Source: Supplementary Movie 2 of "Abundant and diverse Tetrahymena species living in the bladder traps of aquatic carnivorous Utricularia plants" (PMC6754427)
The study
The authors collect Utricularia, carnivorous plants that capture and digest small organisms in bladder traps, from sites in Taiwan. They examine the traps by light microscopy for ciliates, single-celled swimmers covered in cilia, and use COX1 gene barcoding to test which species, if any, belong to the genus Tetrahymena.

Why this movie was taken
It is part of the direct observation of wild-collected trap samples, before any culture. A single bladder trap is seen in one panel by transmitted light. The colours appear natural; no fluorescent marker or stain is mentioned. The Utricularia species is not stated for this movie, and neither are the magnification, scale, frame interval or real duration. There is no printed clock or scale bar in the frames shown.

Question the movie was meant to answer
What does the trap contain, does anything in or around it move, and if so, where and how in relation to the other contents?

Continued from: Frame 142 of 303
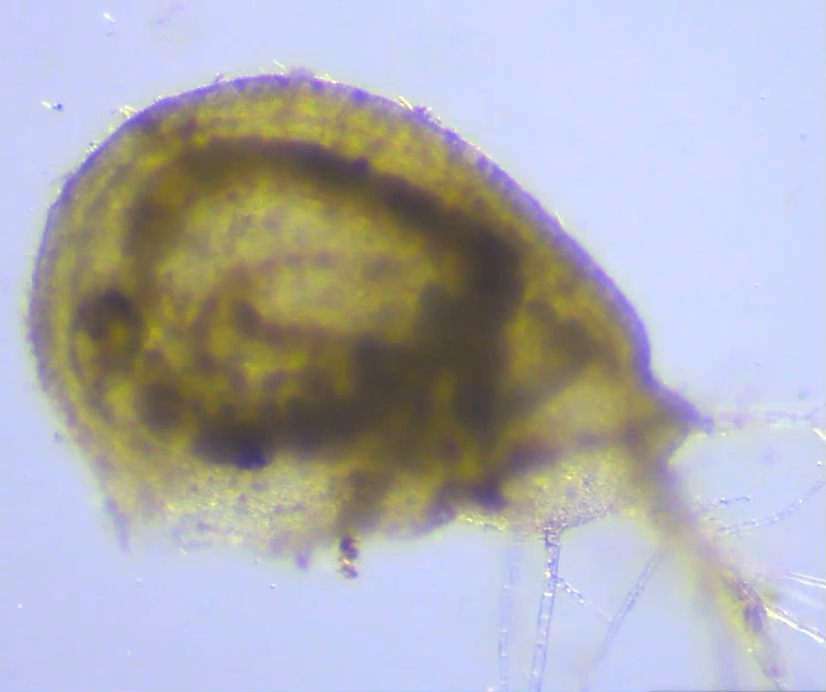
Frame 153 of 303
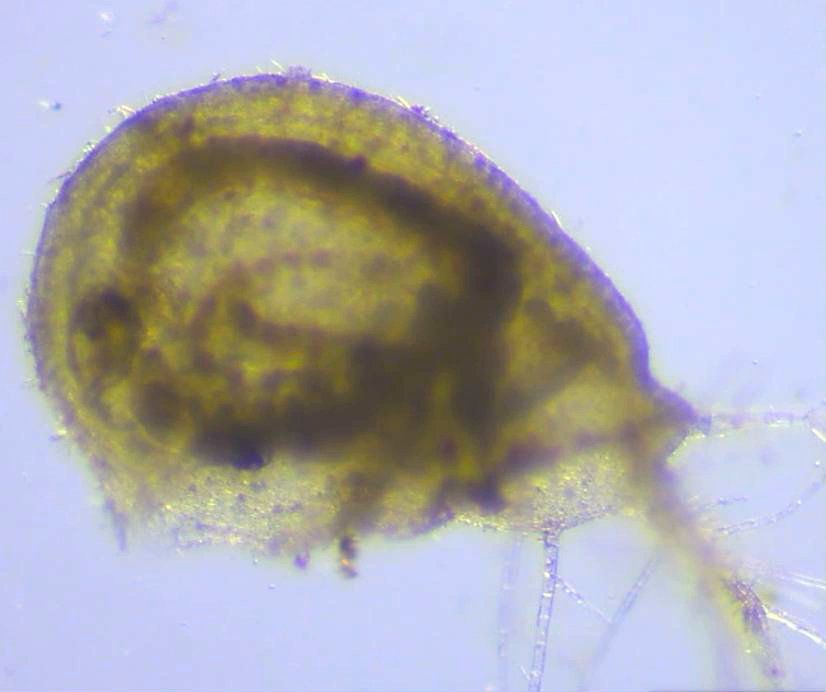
Inside the resting trap, fine detail returns and the glints beside the dark band become visible again. Most of it comes back in a single step across the wall, hairs and contents, so a video refresh on top of slowly improving focus explains it better than any act of plant or prey. A fine, mesh-like grain around the rounded end crosses both the dark band and the paler gap, so that grain probably belongs to wall cells and small glands lying over the contents. It keeps its pattern, unlike the glints that rearranged there earlier.

The refractile patch beside the oval body now separates into several short, oblique streaks. Clustered small cells or lodged fragments could look like this, and the change in sharpness prevents a claim of turning.

Outside, the small body against the wall near the oval body shows again as an elongated cell-like form, bright on one side and dark on the other. It has therefore probably stayed with the trap through the blurred stretch. The oval body and row of rounded bodies stay put, and the wall keeps its outline, so there is no sign of struggle, firing or measurable pumping.

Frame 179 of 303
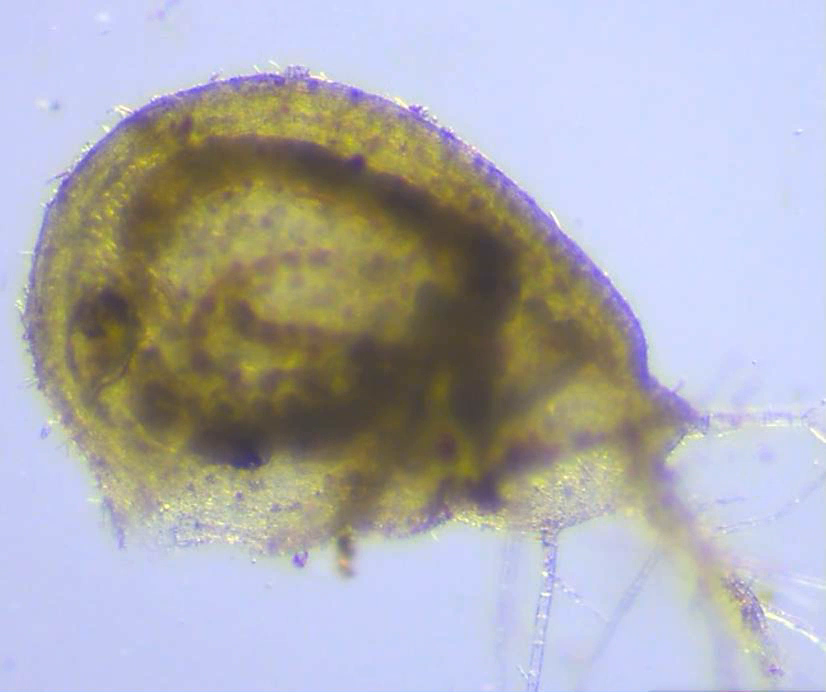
Small bodies are moving again on both sides of this trap's wall, or rather have come back into view as focus recovers. In the gap between the dark band and the wall, just above the oval body, glints build into a band of short streaks that keeps rearranging, while the wall and the oval body hold their patterns. Improving focus explains their brightening, but not their reshuffling late in the interval.

Outside, the elongated body beside the wall turns until it lies nearly along it and moves a short way back, away from the pale lower side. It then swings outward and starts the opposite way. Turning and reversing beside a still wall suits a self-propelled cell better than drifting debris, though no cilia are resolved.

The thin, curved lower rim of the oval body comes back into focus below its dark cap, as it looked at the start, so it is probably the edge of a thin shell and not a moving limb. Wall glands also sharpen across the pale centre. The door-side edge keeps its angle and the wall its outline, so the trap neither fires nor measurably pumps.

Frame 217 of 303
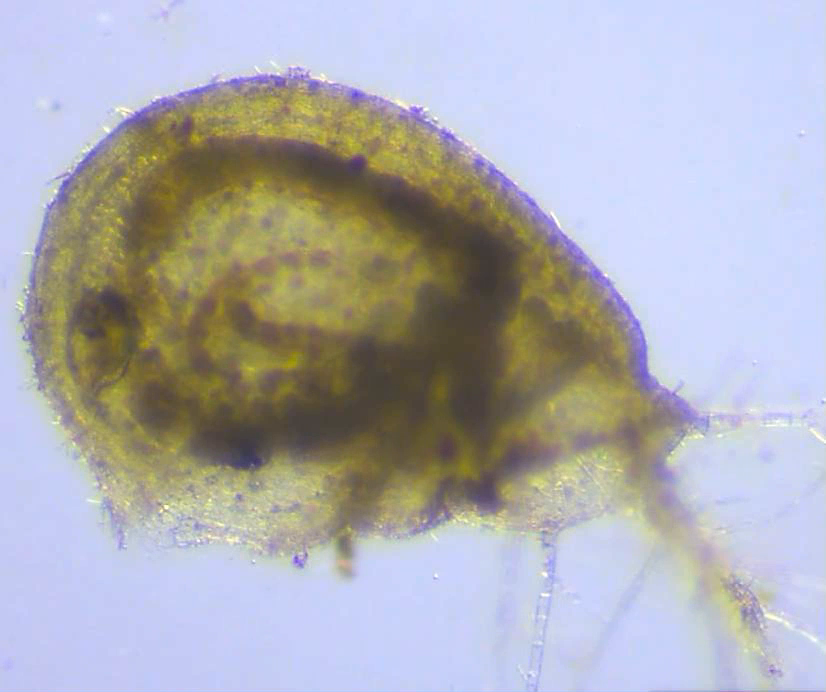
The small elongated body outside the trap is now travelling along its surface. It swings round beside the oval body, then creeps toward the pale lower side, looking bright and slender at first and later short and dark, until it fades among the wall hairs. The hairs and the specks resting on the glass hold their places, so drift of the preparation does not explain it. After turning and backing up in one place, such a move suits a ciliate gliding over the wall, although no cilia are resolved.

Inside, the glints between the dark band and the wall keep regrouping. Around the middle of the interval, one compact fan of streaks closes into a small rounded outline and then dissolves, while the wall beside it is unchanged and focus is steady. Crowded cells turning as they graze would look like this.

Late in the interval, a separate tiny speck moves through open water away from the trap's lower side. It is visible at the same time as the body on the wall, so they are two different bodies. The trap neither fires nor measurably pumps, and the probable shell stays still.

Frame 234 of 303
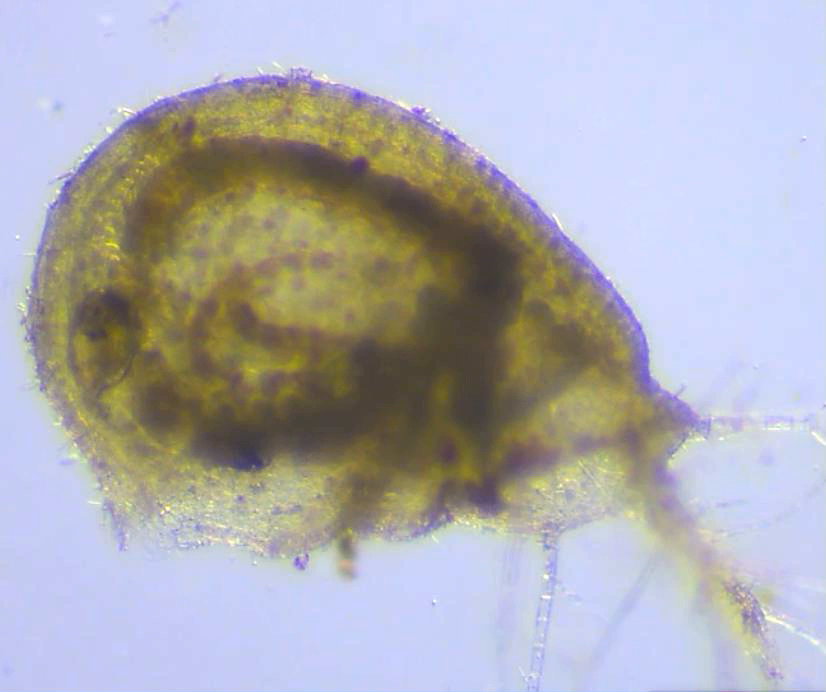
Small free bodies around the trap move in at least two ways. Partway through, a tiny round speck enters from open water beyond the rounded end and approaches the wall at a fairly even pace along a nearly straight, oblique path. Meanwhile the speck below the trap moves steadily farther from it. Slow flow or settling could carry both. The elongated body on the wall instead stays half hidden among the hairs near the pale lower side, and by the end it swings out from them. It does not share the specks' steady travel, so it may be a cell moving over the surface, though the hairs could also hold a fragment there.

Inside, short streaks in the gap between the dark band and the wall fade, brighten and change shape, standing out most at the end. The surrounding wall and the probable shell keep their patterns, so focus or drift does not explain the change. Crowded, turning ciliates fit it better than lodged fragments.

The probable shell stays still, and the trap neither fires nor measurably pumps.

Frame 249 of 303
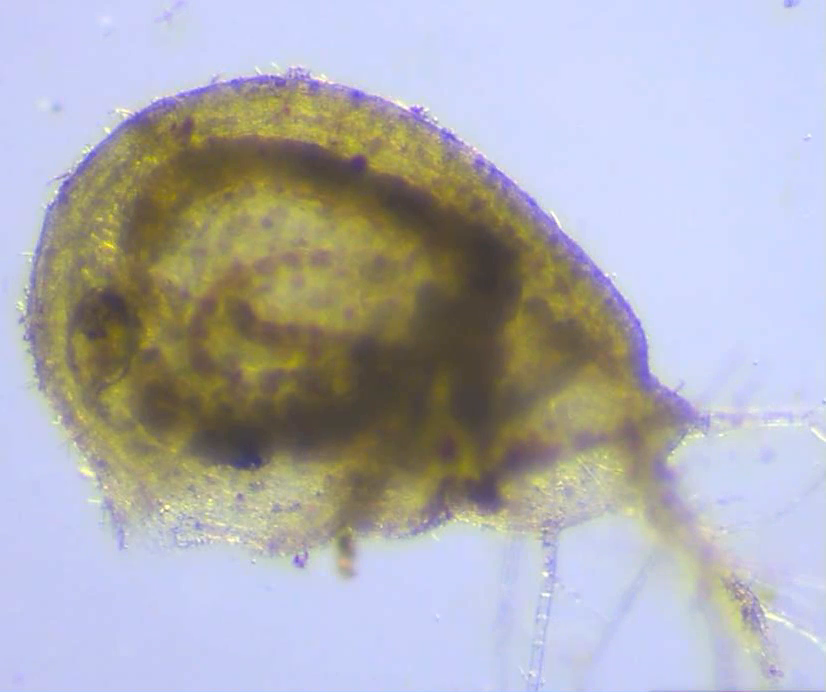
The elongated body outside moves again while the trap stays at rest. It swings in to lie along the wall and creeps less than its own length farther toward the pale lower side, bright and spindle-shaped. A cell gliding over the surface would do this, though current could help to push it.

The tiny speck that was approaching the rounded end reaches a wall hair and then slows just beside the wall. It stays outside and is not seen entering. The speck below the trap moves slightly farther away and fades, probably leaving the focal plane, while one in open water on the mouth side wanders slightly in a different direction, so a single uniform flow is too simple.

Late on, a darker, larger body appears at the edge of the view, far from the trap. It could be a swimmer or loose debris, and its path is still too short to tell.

Inside, the streaks between the dark band and the wall keep changing shape while the wall beside them does not, again as turning cells would. The oblique edge inside the mouth holds its angle, the trap neither fires nor measurably pumps, and the probable shell stays still.

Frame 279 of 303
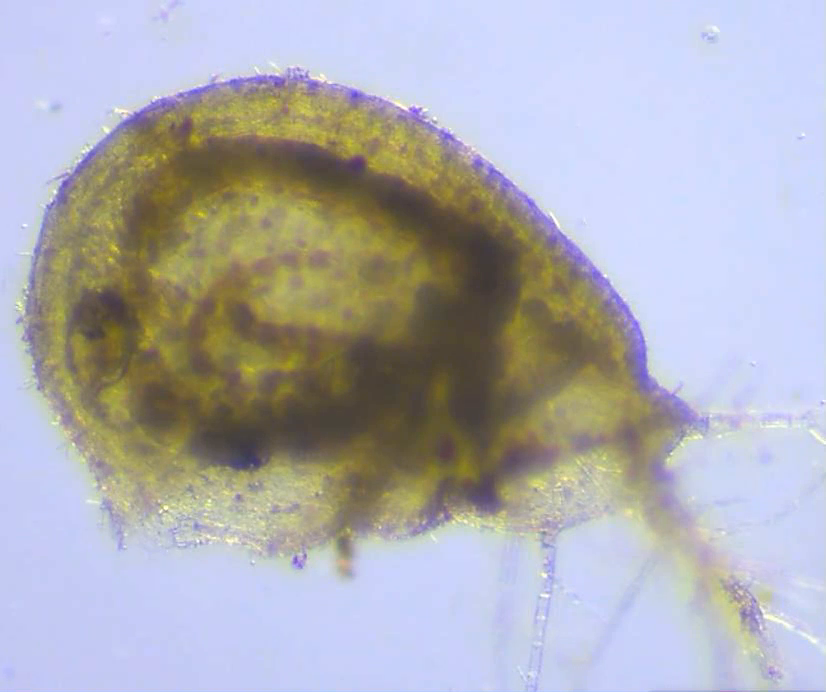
A free body in the open water is tumbling as it travels, while the trap stays at rest. The large dark body from the edge of the view follows a nearly straight oblique path toward the trap without reaching it. It alternates between a pale, rounded face and a thin dark rod, turning edge-on about every ten frames. A drifting flake or diatom would behave this way, but so could a flattened ciliate. A plump, pear-shaped cell like Tetrahymena fits the thin profile less well, and no cilia are resolved.

The elongated body on the outer wall slips over the trap's margin early on and is lost. The speck beside the rounded end, or one like it, now moves away from the pale lower side, reversing its earlier course. Another speck leaves the convex wall nearer the mouth and travels the same way. The large body crosses in a different direction, so one uniform flow cannot carry them all, though flow may differ with depth.

Inside, streaks between the dark band and the wall regroup, then dim by the end, while the wall and the probable shell keep their patterns. The plant neither fires nor measurably pumps.

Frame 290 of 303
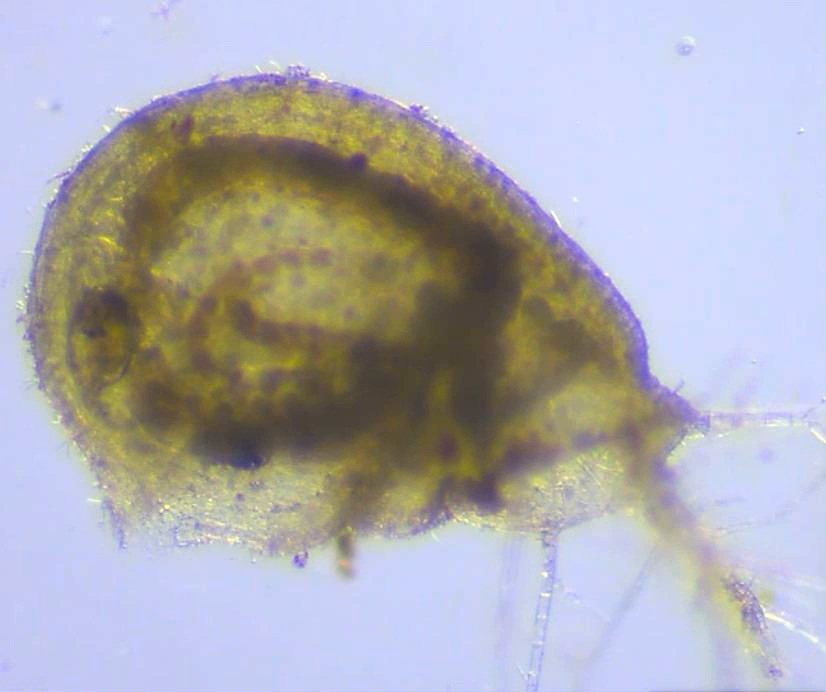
Small refractile bodies in the gap between the dark band and the wall, just above the probable shell, are very probably turning or jostling where they lie. Their short oblique streaks keep changing in brightness and shape and stand out most at the end, while nearby wall glands and outer hairs stay about equally sharp and in place. Crowded ciliates grazing on bacteria around the remains could look like this, but no cilia or long path is resolved, and compression may add flicker.

Outside, the large free body keeps its steady oblique course toward the trap and turns over again, from rounded to a thin dark rod and back. The repeated flip at a nearly even pace fits a flat flake or diatom tumbling in slow flow, though a flattened ciliate rolling as it swims is not excluded. Two small specks, one off the rounded end and one off the convex wall, continue in their own directions.

The shell and row of rounded bodies stay still, and the wall keeps its outline, so neither firing nor measurable pumping drives these motions.

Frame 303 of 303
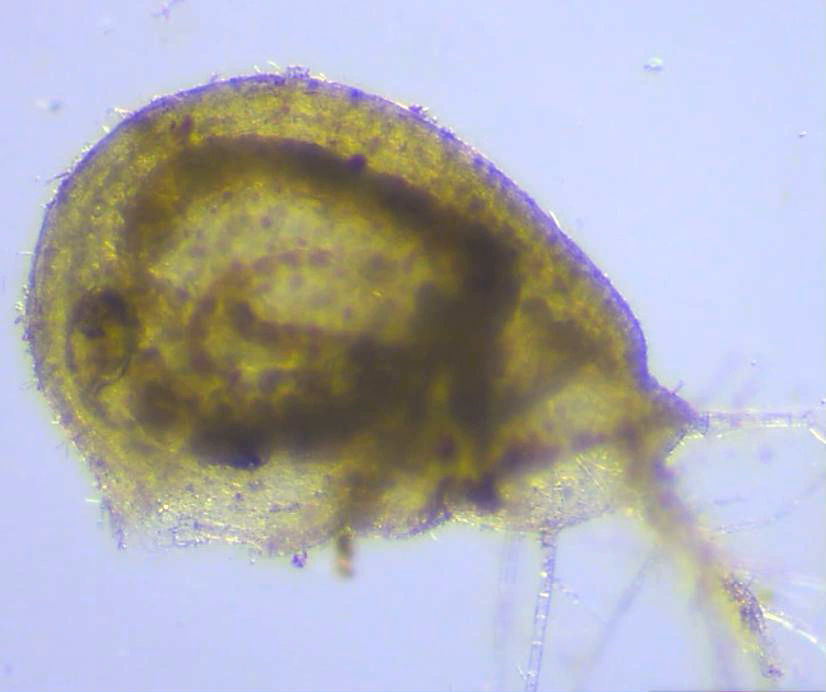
Small refractile bodies are very probably moving inside the trap to the end of the movie, although none can be followed far. In the gap between the dark band and the wall, just above the probable shell, a long bright streak breaks up, glints scatter, and new short streaks and small rounded outlines form. Meanwhile the shell's rim, wall glands and outer hairs stay in place and about equally sharp. The pattern changes across much of this strip, as expected of crowded ciliates turning while they graze on bacteria around the remains, but cilia are unresolved, and species cannot be read from this movie.

Outside, the large body continues toward the trap and flips again from rounded to dark rod and back, still consistent with a tumbling flake or diatom. The movie ends with the shell motionless and the trap neither firing nor measurably pumping, so the activity inside is probably that of its inhabitants.

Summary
A Utricularia bladder is a living, thin-walled chamber that sucks in small prey; in other studies, wall glands then secrete enzymes and absorb nutrients. This trap was already loaded at frame 1, with dense dark material curving through its lumen and an oval, shell-like body near the rounded end. Through frame 303 it did not fire, and the oblique edge inside the mouth held its angle. Slow pumping cannot be excluded, because the side walls bow mainly along our line of sight. The oval body never stirred, suggesting dead prey or an empty carapace.

Small refractile bodies very probably moved inside it throughout. In the gap between the dark band and the wall, next to the shell, glints rearranged within about ten frames, while the wall and the shell kept their patterns. This is clear in frames 1-82 and 153-303; blur hides most of it between. Weaker changes ran along the band's inner margin. Outside, an elongated body settled on the wall by frame 14, pivoted there, reversed, and crept along the wall until about frame 254. Specks and a larger tumbling body also crossed the water. Real durations are unknown.

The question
The trap contains dense dark remains, a shell-like body and a curved row of rounded bodies, all of which stay in place. Small bodies very probably move among the remains, crowded on both sides of the dark band near the shell, turning and jostling more than swimming away. Others move outside: one lives on or rests against the wall for much of the movie, and several travel through open water. The authors caption this movie as Tetrahymena-like ciliates associated with decaying animal prey, and the movement fits that. Cilia are not resolved, though, so the frames alone cannot prove ciliates, let alone a genus. In U. reflexa, traps hold dense populations of bacteria-eating Tetrahymena [PMC6297986], so a microbial food web on the prey is plausible. The opaque remains could hide other swimmers.

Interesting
First, the movement is concentrated in one patch of the remains beside the probable shell. Microbes may gather where decaying prey feeds bacteria. My confidence that something moves there is high, that it is ciliates moderate. Higher-magnification, fixed-focus films at several depths could map cells, and fixing a matched trap should abolish the movement.

Second, two outside bodies behave differently. The one on the wall turns, backs up and moves on, as a self-propelled cell would. The larger one flips between a rounded face and a thin rod about every ten frames on a nearly straight path, as a flake or diatom tumbling in flow would, although a flattened ciliate is possible. Tracer beads would reveal flow, and closer imaging would show any cilia.

Third, the loaded trap never visibly reset or fired. It may already be set, be pumping too slowly to detect, or be damaged. Confidence that it did not fire is high, but in any cause low. Touching the trigger hairs and then measuring trap thickness from the front for an hour would distinguish these.

